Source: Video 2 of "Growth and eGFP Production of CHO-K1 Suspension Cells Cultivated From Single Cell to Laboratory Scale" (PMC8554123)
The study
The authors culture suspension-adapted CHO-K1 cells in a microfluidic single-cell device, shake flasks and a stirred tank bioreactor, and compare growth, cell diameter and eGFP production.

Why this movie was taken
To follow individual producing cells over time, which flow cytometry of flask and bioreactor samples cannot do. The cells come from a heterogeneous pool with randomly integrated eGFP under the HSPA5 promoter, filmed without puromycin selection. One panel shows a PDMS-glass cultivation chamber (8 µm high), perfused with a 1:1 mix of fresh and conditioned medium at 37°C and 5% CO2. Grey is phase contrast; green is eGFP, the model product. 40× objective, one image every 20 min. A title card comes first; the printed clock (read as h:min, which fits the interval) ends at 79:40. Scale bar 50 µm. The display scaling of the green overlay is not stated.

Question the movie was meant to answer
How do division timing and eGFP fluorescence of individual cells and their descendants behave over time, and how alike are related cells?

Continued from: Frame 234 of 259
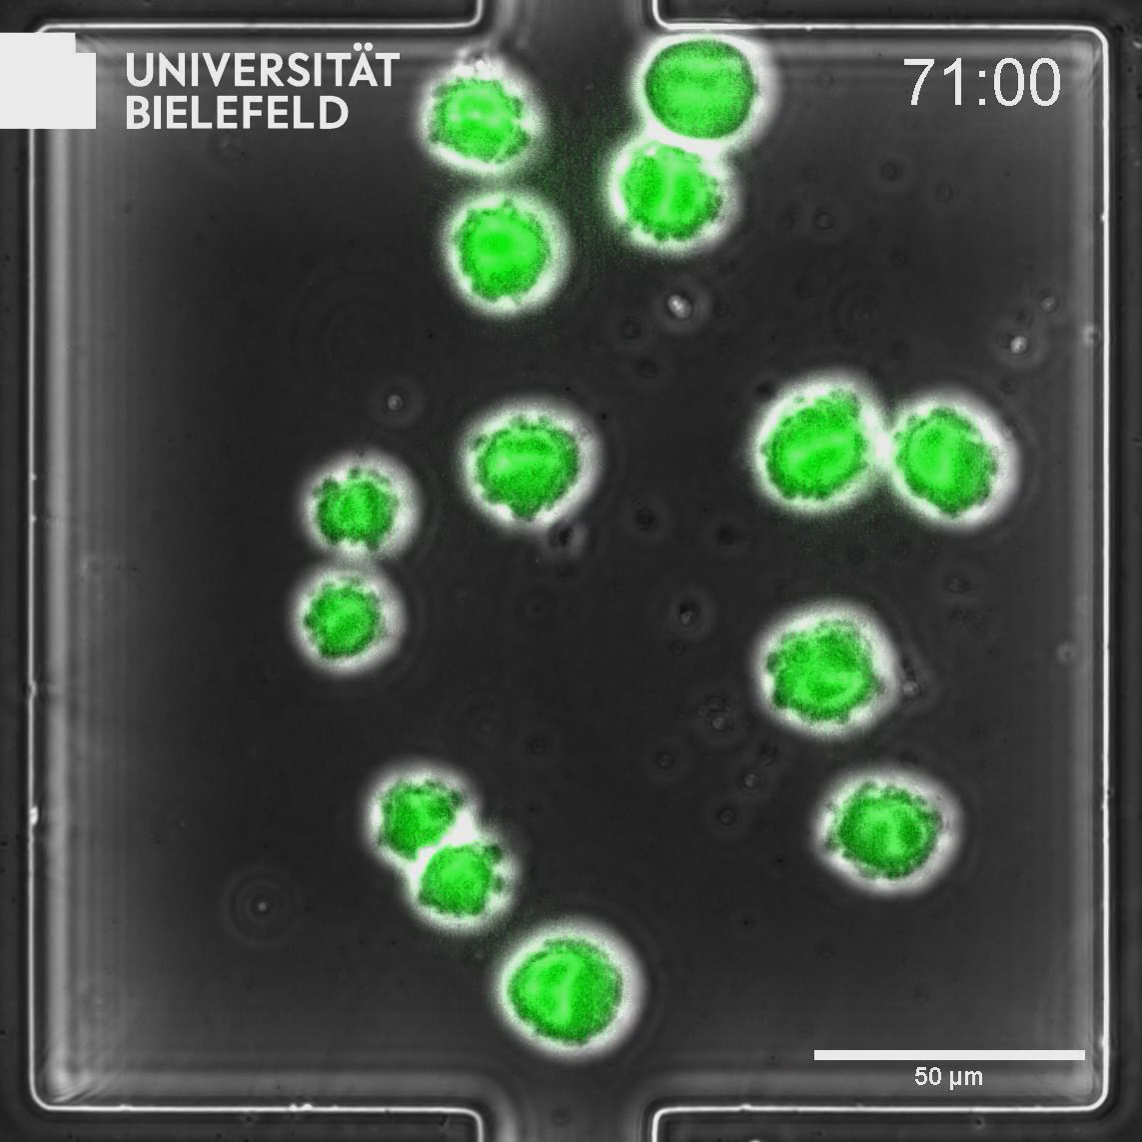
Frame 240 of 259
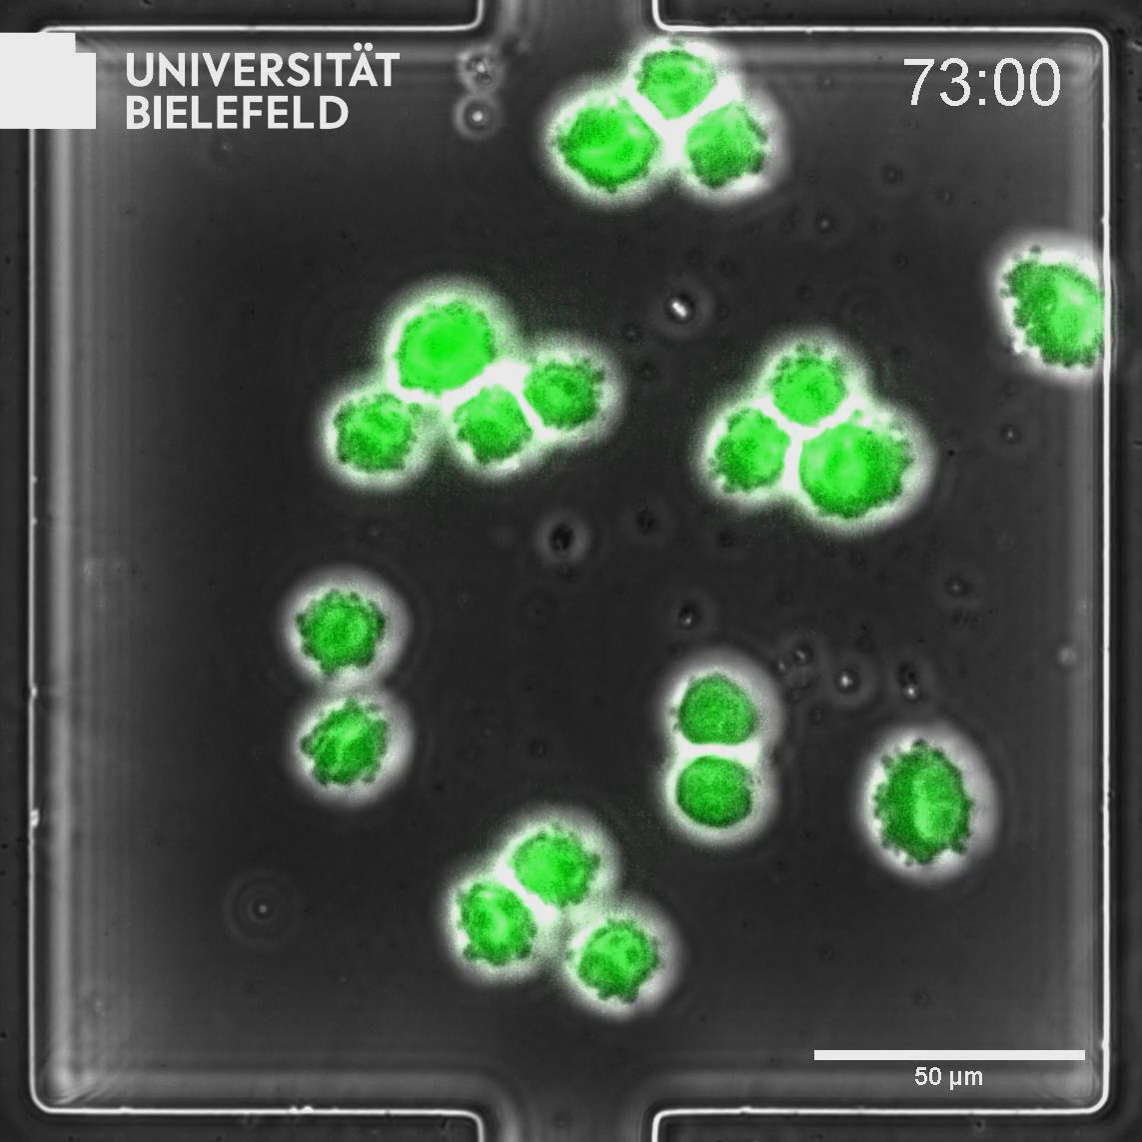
The division wave peaks: five CHO cells divide within 2 h, bringing the chamber from fourteen to nineteen. Each cell loses its knobs and rounds before two nearly equal daughters replace it. The cell near the opening, suspected of entering mitosis, has divided by 71:20, and two more divide by 72:00, a fourth by 72:40 and a fifth by 73:00. The last was a smooth oval at 72:40 and split across its long axis, so it was probably in anaphase, with spindle elongation stretching it. Its daughters, about 14 to 15 µm across, are still smooth, whereas the pair born by 72:40 has regained knobs, which suggests that cortical blebbing resumes within about 20 min of cleavage.

The two that divide by 72:00 are probably sisters with equal cycles of 13 h 20 min. Cycles in the seven divided so far ran from 11 to 14 h. Birth order is mostly kept but not strictly: the divider at 72:40 was born three hours after the earliest and took only 11 h. The five undivided cells, mostly about 18 to 20 µm, are all later-born. Newborn eGFP is evenly matched within pairs, consistent with passive partition, while clustering still inflates brightness.

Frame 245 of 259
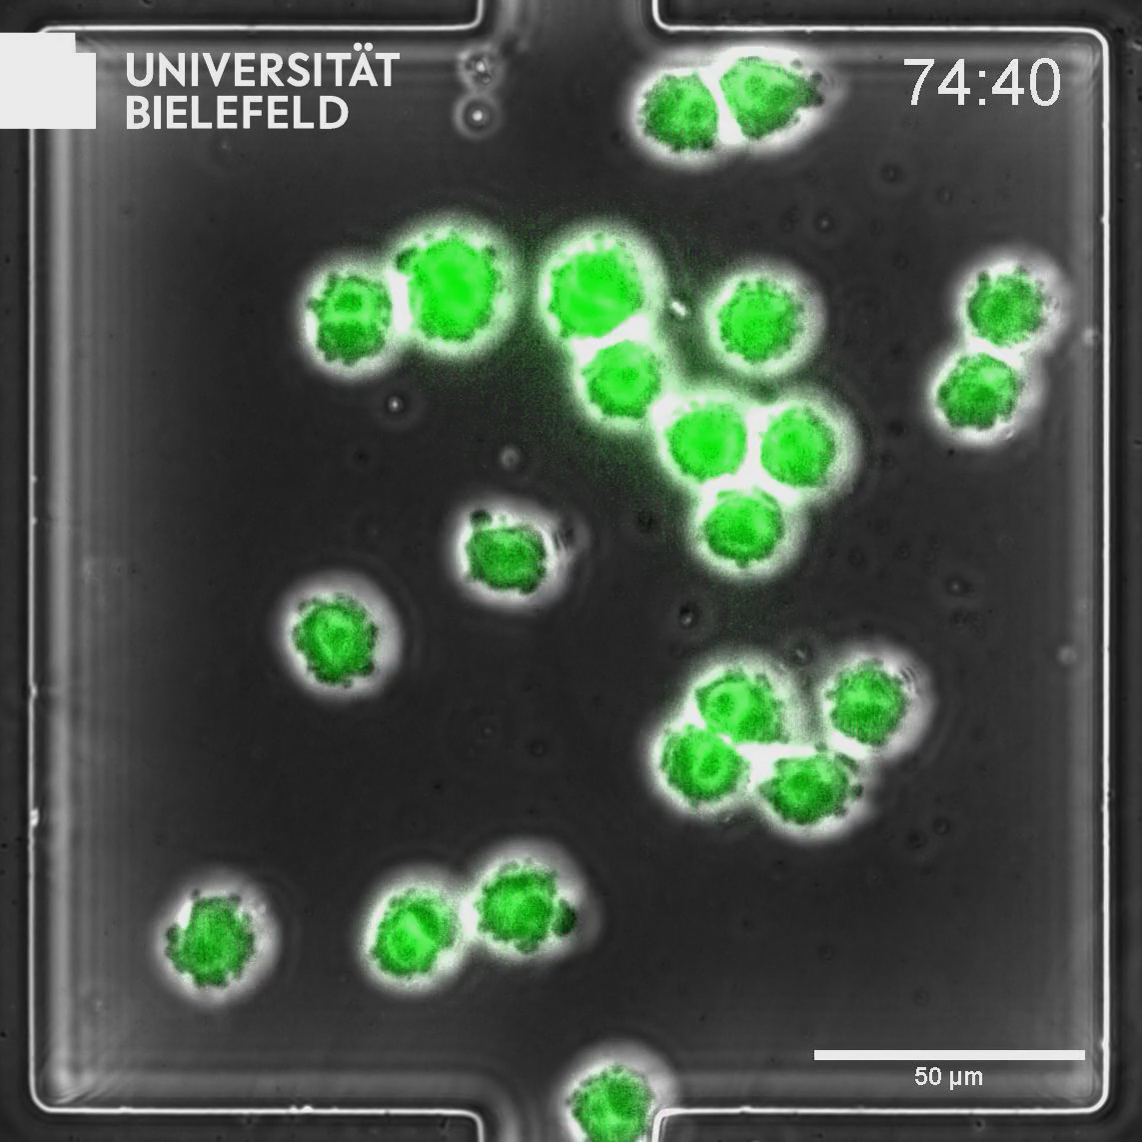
Three more CHO cells divide almost together, taking the chamber from nineteen to twenty-two cells and leaving only two of the twelve from the previous generation undivided. All three mothers still carry blebs at 73:00. By 73:20 one is cleaved into two smooth lobes, while two are smooth and rounded or oval, and by 73:40 three nearly equal pairs have formed and regained knobs. The previous newborn pair also has knobs by 73:20, supporting quick cortical recovery after mitosis.

Ten divisions have now occurred within about 4 h, after the mothers' births spanned 3 h. Two of these three mothers are probably sisters, born at 59:40 and dividing within 20 min of each other after nearly 14 h; the third took about 12 h. The two undivided cells, roughly 18 to 20 µm across, are by the best tracking the last-born sisters, from 63:40, so they are not yet overdue. They still bear blebs and are the brightest, as expected if longer growth accumulates eGFP, although clustering adds light.

One cell dims within about 20 min of leaving its cluster, again probably optically. Another enters the channel opening and may be lost, leaving its family record incomplete.

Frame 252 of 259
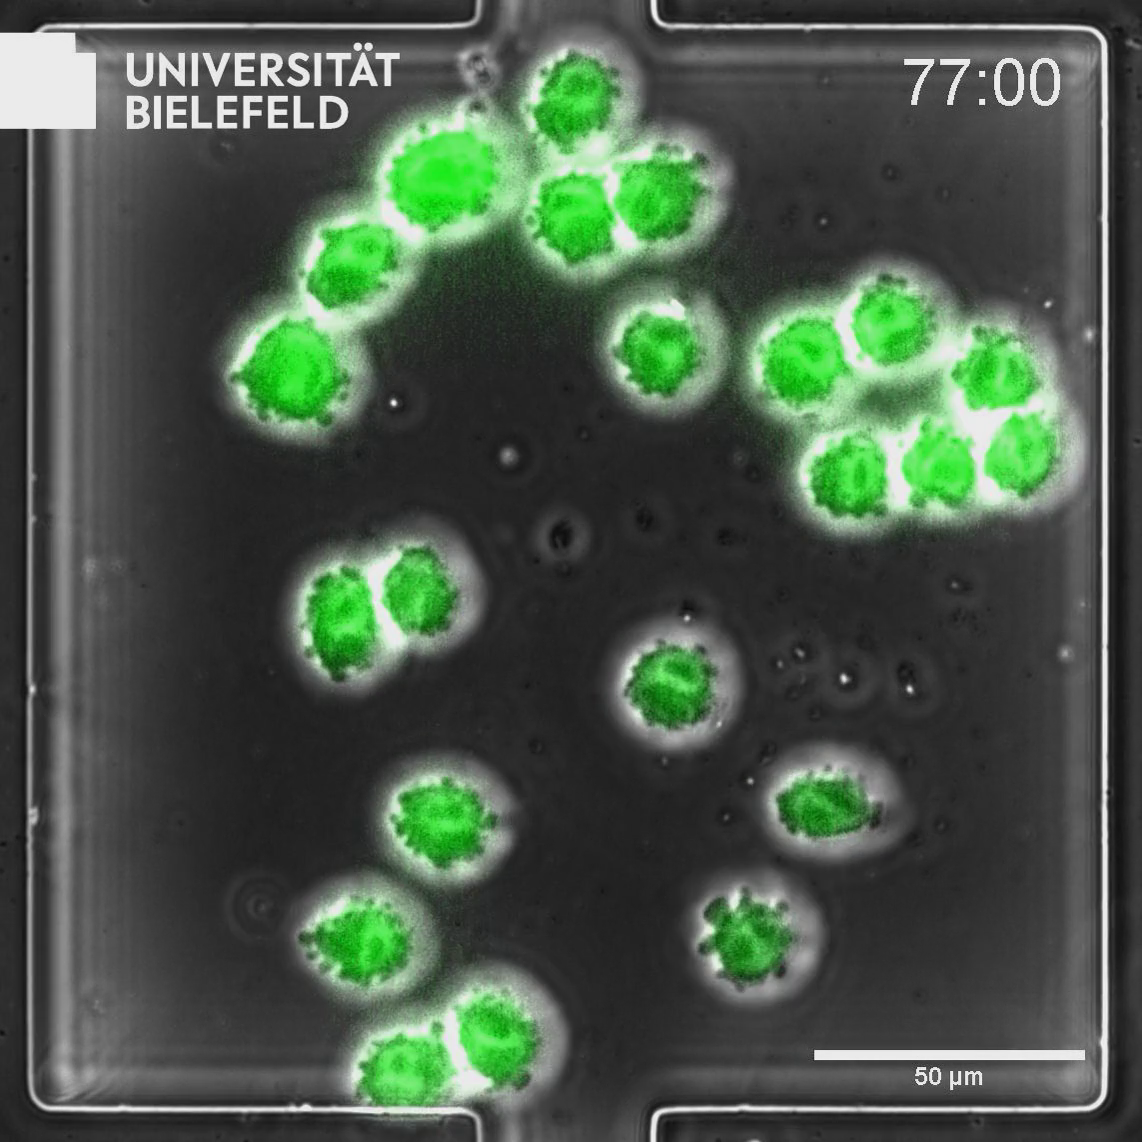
All twenty-two CHO cells stay in interphase, so the division wave has paused. The recent daughters keep their knobs and are mostly about 15 to 17 µm across, as expected only 3 to 7 h after birth. The two late cells, roughly 19 to 20 µm, still bear fine blebs and show no clear mitotic rounding. If they are the last-born sisters, as tracking suggests, their cycles have reached 13 h 20 min. Their mother took 15 h, the longest of her generation, so a slightly slow cycle may run in this branch, although one family cannot show inheritance.

Both late cells remain among the brightest when they separate from each other and have fewer neighbours around 76:20. Clustering alone therefore seems unlikely to explain their signal; thicker bodies and eGFP accumulated over a longer interphase probably contribute, though higher HSPA5-driven expression is possible.

The smaller cells keep exchanging partners. Six or seven gather near the wall and look bright, while the former lower cluster disperses and looks dimmer, again probably through light spread. The cell in the channel returns with two neighbours, so the feared loss has not occurred.

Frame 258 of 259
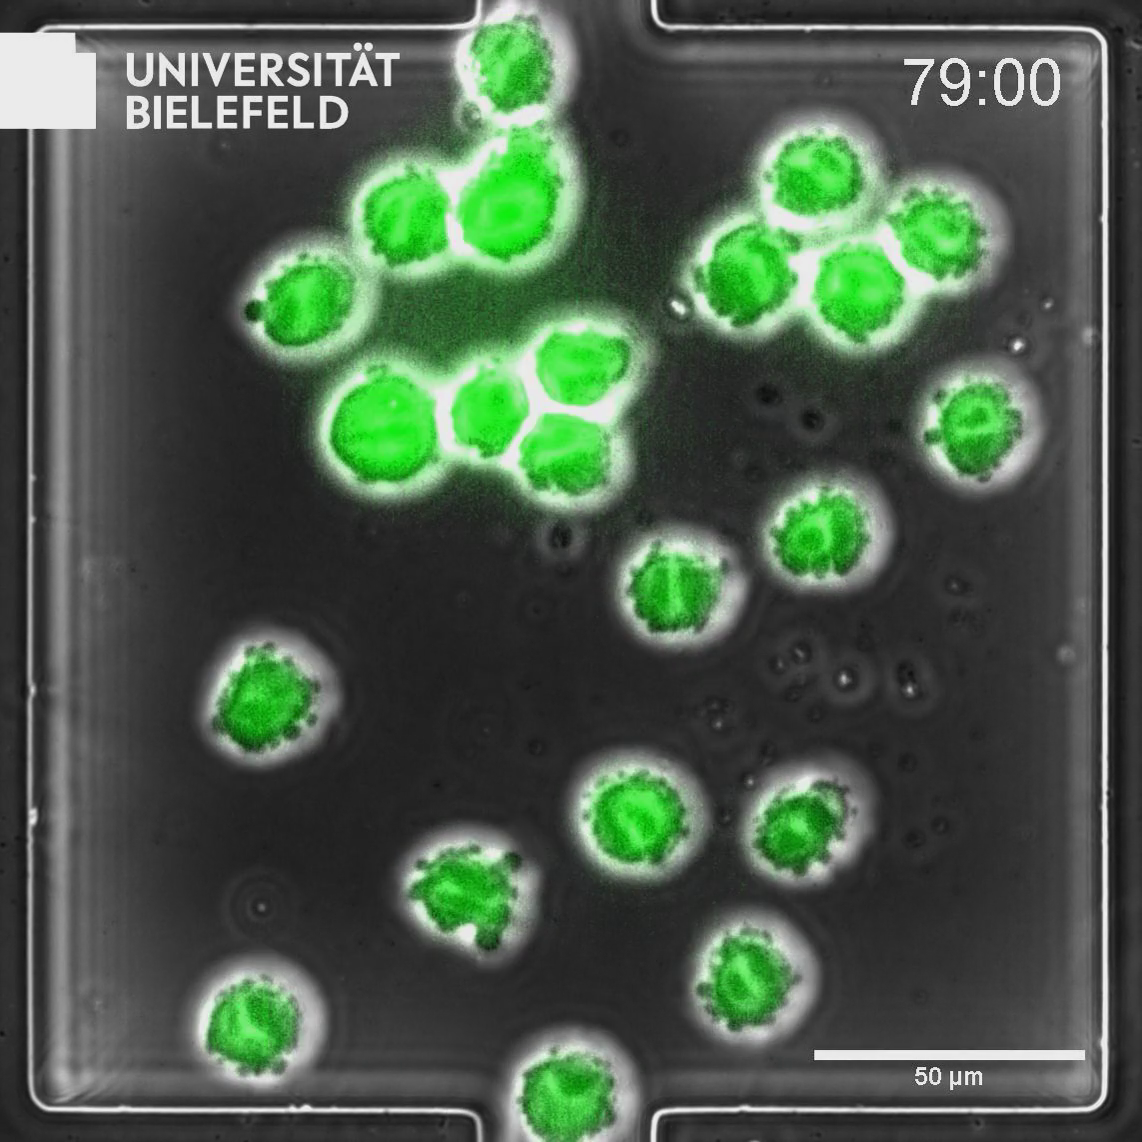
One of the two late CHO cells is probably entering mitosis: still knobbly at 78:40, by 79:00 it has become almost smooth, round and about 20 µm across, the form that preceded earlier divisions. No furrow is visible. Traced to the birth of the last-born pair, it is 15 h 20 min old, close to its mother's 15 h. The other late cell, probably its sister, still keeps its blebs.

The other twenty cells remain in interphase, most now about 16 to 19 µm across, consistent with slow growth 5 to 9 h after birth. All twenty-two persist, although some enter the openings. If they all descend from the founder, its lineage has doubled about every 18 h on average, but this includes the founder's long first interval; cycles completed since the third round took only about 11 to 15 h.

The late cells stay brightest even as their neighbours change, supporting accumulated eGFP and thicker bodies over clustering alone. Smaller cells brighten on gathering beside the rounded one within an hour, again probably optically. No cell appears to have lost HSPA5-driven expression.

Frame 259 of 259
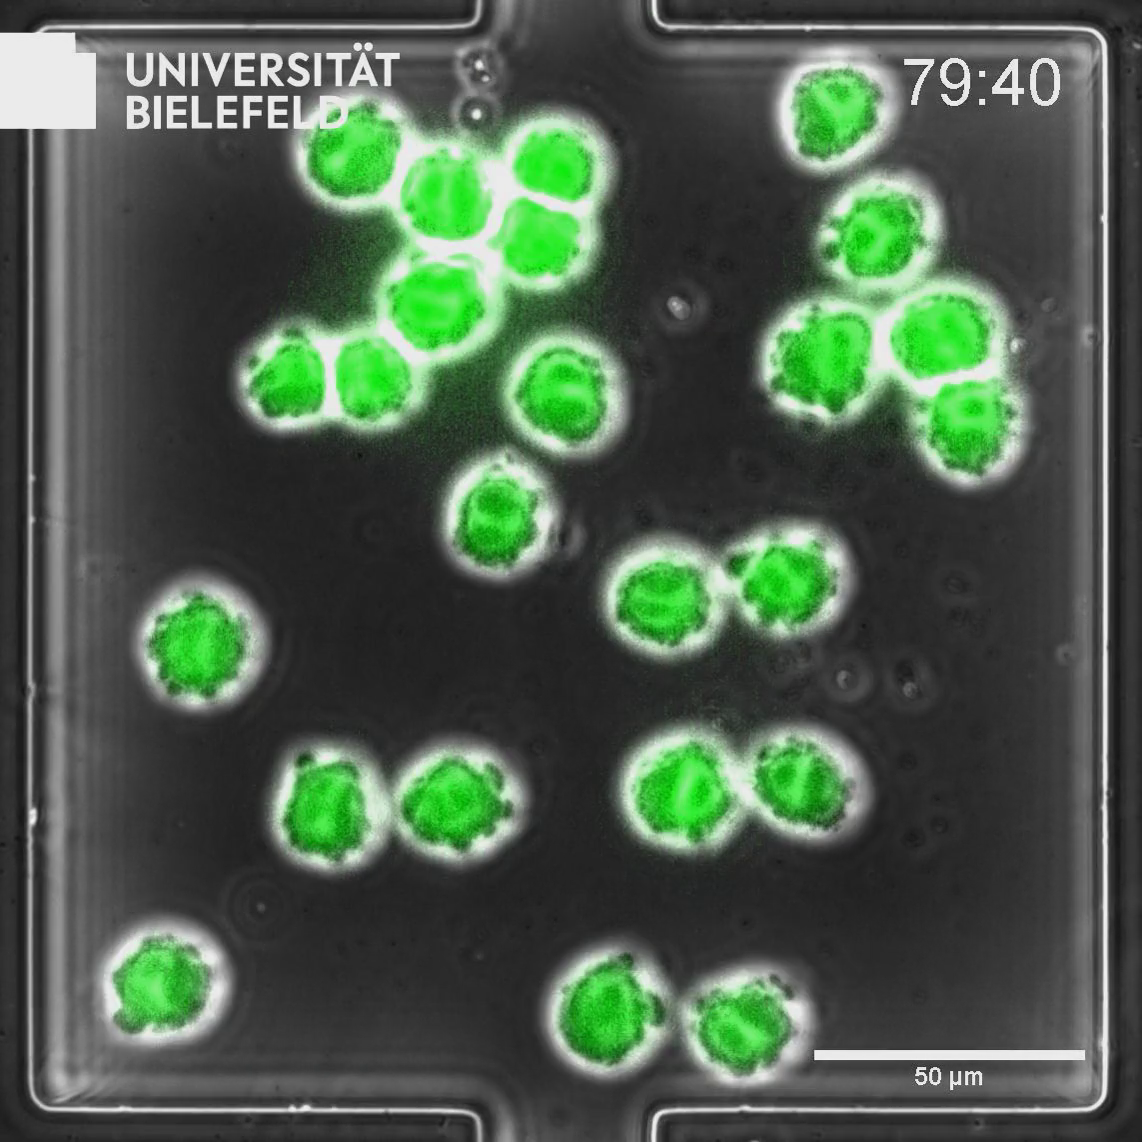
Both late CHO cells have most probably divided, taking the chamber from twenty-two cells to twenty-four. The cell that had rounded by 79:00 is replaced by two touching daughters about 14 µm across. Its knobby counterpart near the opening is replaced by a flat-faced pair of about 15 µm, although its rounding and furrowing fall between the frames, which here are 40 min apart. Entry from the opening is possible, but no cell of 20 µm or more remains, so all twelve cells have probably doubled.

By the best tracking these two were sisters born at 63:40, so both cycles lasted between 15 h 20 min and 16 h, like their mother's 15 h. This round nonetheless spanned 10 h against 5 h for the births, so synchrony across the whole family is loosening while sisters stay close.

If all descend from the founder, the lineage doubled about every 17 h, but the last two generations averaged nearer 13 h. The new daughters' eGFP resembles that of their clustered neighbours, consistent with passive partition of a long-lived protein. All twenty-four still fluoresce, so no silencing is evident without puromycin over these few generations.

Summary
The CHO-K1 cells grow in interphase, round up for mitosis and pass cytoplasmic eGFP to their daughters, while HSPA5-driven synthesis probably replaces what growth dilutes. Two fluorescent cells were present at 0:00; the dimmer one grew and brightened too, then left the chamber by 10:20, probably wandering out rather than dying. The other grew from about 13 to 21 µm, rounded at 21:00 and divided unequally by 21:40. The larger daughter divided at 34:20, the smaller only at 44:20; the larger one's two daughters followed at 46:40 and 48:40, giving six cells. All six divided between 58:40 and 63:40, and a quiet interphase followed. The next wave began at 69:40 and took twelve cells to twenty-four by 79:40. Dividing cells lost their surface blebs, rounded and, except for the founder, split into nearly equal pairs within about an hour, then regained blebs. The lineage doubled about every 17 h from 0:00, if all cells descend from that founder, but cycles in the last two generations averaged about 13 h. Every visible cell fluoresced, and none visibly died.

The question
The movie answers it partly. After the unequal first division, one sister took 12 h 40 min and the other 22 h 40 min (frames 87, 153 and 186). Every later cycle lasted about 11 to 16 h. Sisters were more alike than the family as a whole: the three pairs born at 44:20 to 48:40 differed by about 20 min, 1 h and 2 h (frames 201 to 218), and the six pairs of the next generation by 0 to about 1 h 40 min (frames 230 to 259). The last wave still spanned 10 h against 5 h for the births. Close contacts leave some of the later links less certain. New daughters matched closely in eGFP, and no clearly separate dim or bright branch appeared, although the two last-dividing cells, probably sisters, were the brightest, as their mother had been. Cell thickness, stray light, the chamber wall's glow and possible saturation affected brightness. Across unrelated cells there is one hint: at similar size the lost founder had only about half the signal of the other. With one family remaining, heterogeneity across the pool is not tested.

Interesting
First, the smaller-born sister grew to about 20 µm before dividing, 10 h after her sister, and her daughters then had ordinary cycles of over 14 h. This could mean that size control lengthens the cycle of small daughters; many mammalian cells behave as near-adders that correct unequal births only partly [PMC6095894]. I am only moderately confident, as it is one pair and volume was not measured. Tracking many unequal pairs with a FUCCI cell-cycle reporter and volume measurement would test it. The 8 µm ceiling may also have caused the unequal division, since confinement does so in other cells [PMC6095894]; taller chambers would test that.

Second, interphase blebs vanished before cleavage and returned within about 20 min. The same happens in the study's companion phase-contrast movie of CHO-K1 growth, so the pattern is clear, but its cause is not; the mitotic cortex probably binds the membrane more firmly, as ERM proteins are known to do in mitosis [PMC7423972]. Imaging labelled actin, myosin and phosphorylated ezrin every minute, with inhibitors of each, would test this.

Third, weakly adherent cells travelled up to about 40 µm within 100 min in different directions. Random wandering of suspension CHO cells is known from similar chambers [PMC9995442], but its mechanism is open: bleb-based movement, uneven flow or being pushed by neighbours. Stopping perfusion, varying chamber height, tracking inert beads and inhibiting myosin would separate these.

